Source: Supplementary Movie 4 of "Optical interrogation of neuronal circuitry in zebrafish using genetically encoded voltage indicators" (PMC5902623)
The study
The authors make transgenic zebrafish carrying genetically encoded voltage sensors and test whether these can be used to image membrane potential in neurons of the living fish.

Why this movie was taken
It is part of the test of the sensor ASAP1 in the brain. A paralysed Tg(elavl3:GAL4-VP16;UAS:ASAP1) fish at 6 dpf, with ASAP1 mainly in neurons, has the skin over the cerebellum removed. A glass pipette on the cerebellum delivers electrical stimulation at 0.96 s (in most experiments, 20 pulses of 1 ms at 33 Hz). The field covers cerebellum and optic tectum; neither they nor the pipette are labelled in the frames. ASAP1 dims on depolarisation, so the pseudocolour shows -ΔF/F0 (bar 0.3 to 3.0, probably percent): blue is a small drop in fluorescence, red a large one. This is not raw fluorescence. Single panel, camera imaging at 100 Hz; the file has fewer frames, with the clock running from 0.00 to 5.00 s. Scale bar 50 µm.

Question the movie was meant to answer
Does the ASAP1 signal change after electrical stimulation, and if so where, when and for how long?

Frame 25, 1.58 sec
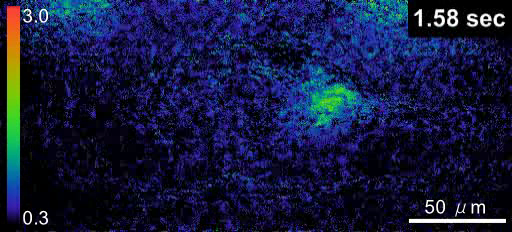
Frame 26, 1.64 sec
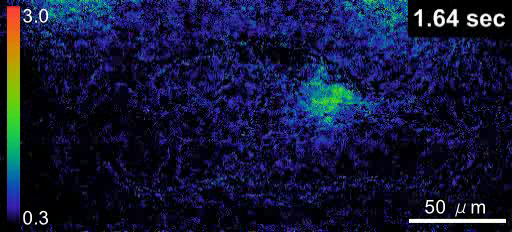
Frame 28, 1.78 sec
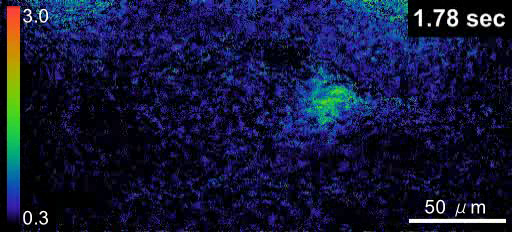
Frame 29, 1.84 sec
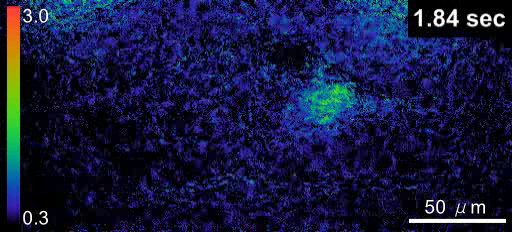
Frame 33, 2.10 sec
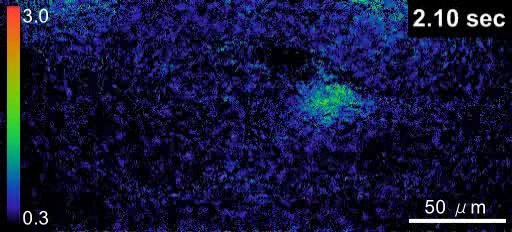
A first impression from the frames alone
A small group of cerebellar neurons stays depolarised for seconds after the usual train would have ended. Frames: ASAP1 dimming in one fixed patch stays above its surroundings from 1.58 s to the last frame at 5.00 s. It shrinks and weakens slowly without spreading, while the rest of the cerebellum is near baseline by about 1.5 s. Known: AMPA currents and ASAP1's slow component end well before this. Inference: a slow local process holds these membranes positive, such as potassium build-up, metabotropic glutamate current, a depolarised Purkinje state, electroporation by the pipette, or lasting displacement. The slow decline argues against a fixed injury or displacement as the whole cause.

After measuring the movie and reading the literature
Lasting signal sits beside the stimulating pipette
After a brief electrical stimulus to one baby zebrafish's cerebellum, the voltage sensor stays dim for seconds in one small spot. The paper's own figure places that spot about 11 µm from the drawn pipette tip and shows that roughly half of the late signal survives a nerve-impulse blocker, so a direct local effect of the current is the likeliest, but untested, cause.

What cannot be tested comes first: this is one patch in one fish, and none of the three other movies records stimulation. No raw frames, voltage-insensitive control or recording from the patch exists. The signal is shown; its cause is not.

After the shock most of the cerebellum fades within about a second, but one spot 17 µm across does not. Its mean falls from 1.47 at 1.11 s to 0.40 at 5.00 s. None of 242 equal patches elsewhere reaches it, and 838 of 870 of its pixels stay lit in most of the last 16 frames, against 36 of 47,611 outside. The tectal corners are also slow, and the rostral neighbour halves in 0.34 s, so the sensor itself is not the slow element.

Figure 5d draws the pipette that the movie hides. The spot lies 2.7 µm from ROI 1 and 11 µm from the drawn tip. ROI 1's published trace already ends about 0.6% high some 6 s after the stimulus. In Figure 5f, from the same fish, blocking sodium spikes with TTX leaves a spot about 7 µm from ours. Its trace lies flat near 0.34% to 7.3 s, against 0.57-0.7% in control (read by eye). So roughly half of the late signal does not need sodium spikes, if the block was complete. Across seven fish only peaks are given (0.73% against 1.4%), so the late part has no count beyond this fish.

The likeliest account is a direct local effect of 3 mA pulses, perhaps membrane leak through electroporation, added to a decaying nerve response. In cultured cells strong pulses leave sustained depolarisation; in mouse hippocampus, voltage returned promptly after stimulation.

Three measurements go against the simplest form of this. The late signal is centred on the core, not the drawn tip (0.59 against 0.08), and Figure 5e is pale at the tip. The spot narrows more than fading and clipping predict, and it is still falling at the end. These support the first reader's view that a fixed injury is not the whole cause, although decay onto an offset fits better in six of six fits. Whether the dimming is voltage is also open: in Figure S5a one patched neuron's voltage returns at once while the optical trace stays raised, though its position is unknown.

Movement, pH, potassium and metabotropic current remain possible. Verdict: real, plotted but undiscussed in the source, and probably in good part a stimulation effect. A membrane-GFP fish and a core-neuron recording, both under TTX, would decide.

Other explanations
1. Movement or focus change at the pipette, ~17% as main cause of the late part. For: flat offset in TTX; dark rim beside the core. Against: stable centroid, narrowing outline, ~0.5 s rise in TTX. Negative values are clipped, so a bright-dark pair cannot be tested.

2. Extracellular potassium or pH, ~15%. ASAP1's fluorophore faces outside (established knowledge), so pH could mimic dimming. For: slow, local, partly TTX-sensitive. Against: a flat course over 5 s in TTX is unexpected for potassium. Not measured.

3. Metabotropic glutamate (mGluR1/TRPC3) current, ~8%. The agonist-evoked current survives TTX in mouse slices. Against: needs glutamate release without sodium spikes, only here. No blocker tested.

4. Bistable Purkinje up-state, ~3%. Zebrafish Purkinje cells are bistable, driven by AMPA climbing-fibre input. Against: a single patch near the pipette, partly TTX-resistant.

5. Bleaching or baseline drift, ~2% as main cause. Fig. 5d ROIs 3-5 end ~0.1-0.2% high and some spinal traces in Fig. 4 drift upward, so it may add to the offset. It cannot make a local step of ~0.6%.

6. Display or codec artefact, <2%: 0 of 242 control patches match, and the published traces show the same.

7. Continued pulses: the log for this movie is not given; single ticks in Fig. 5d,f do not suggest seconds of stimulation.

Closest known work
Nearest: PMC5902623, the source (opened). Same fish and site, and the plateau is plotted in Fig. 5d ROI 1 and Fig. 5f. What is left as new is only the movie's map: the late patch is 17 µm wide, narrows and is offset from the drawn tip. Its cause is not established.

PMC12223188 (opened): strong pulses, including 1 ms, give sustained reversible depolarisation lasting beyond 2.5 s. Differs: cultured S-HEK cells, dye, uniform field.

PMC9748039 (opened): mouse hippocampus voltage imaging; depolarisation in 40/140 Hz stimulation returns quickly at offset. A contrast; different electrode and current.

PMC2680959 (opened): local micropipette electroporation in neural tissue including cerebellar slice cultures, confined to 100-200 µm and transient. Differs: dye or plasmid delivery, ~140 µm tips.

PMC4584246 (opened): bistable zebrafish Purkinje cells; no local electrode patch.

PMC6116156 (opened): mouse mGluR1-TRPC3 slow current by agonist puff.

PMC5987426 (opened): reversible ASAP1 bleaching; bears on drift only.

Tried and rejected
- Noise or display artefact: 0 of 242 control patches reach the core.
- Spreading wave: centroid stable, area shrinks.
- Shrinkage as a clipping effect: rejected; predicted ~1220 px, observed 520 px at 4-5 s.
- Full exponential recovery to zero: worse in 6 of 6 fits. But the core is still falling at the end, so the movie alone does not prove a plateau.
- Patch centred on the drawn tip: tested and not so; 11 µm off. My title and claim now say 'beside'.
- Slow ASAP1 kinetics everywhere: the neighbouring patch halves in 0.34 s.
- Shared fluctuations of core and tectum, r=0.63: a common illumination, bleaching or movement term may exist; it does not make a local step.
- Searches for the same TTX-resistant signal near an electrode with a voltage indicator: no match. A limited search, not proof of absence.

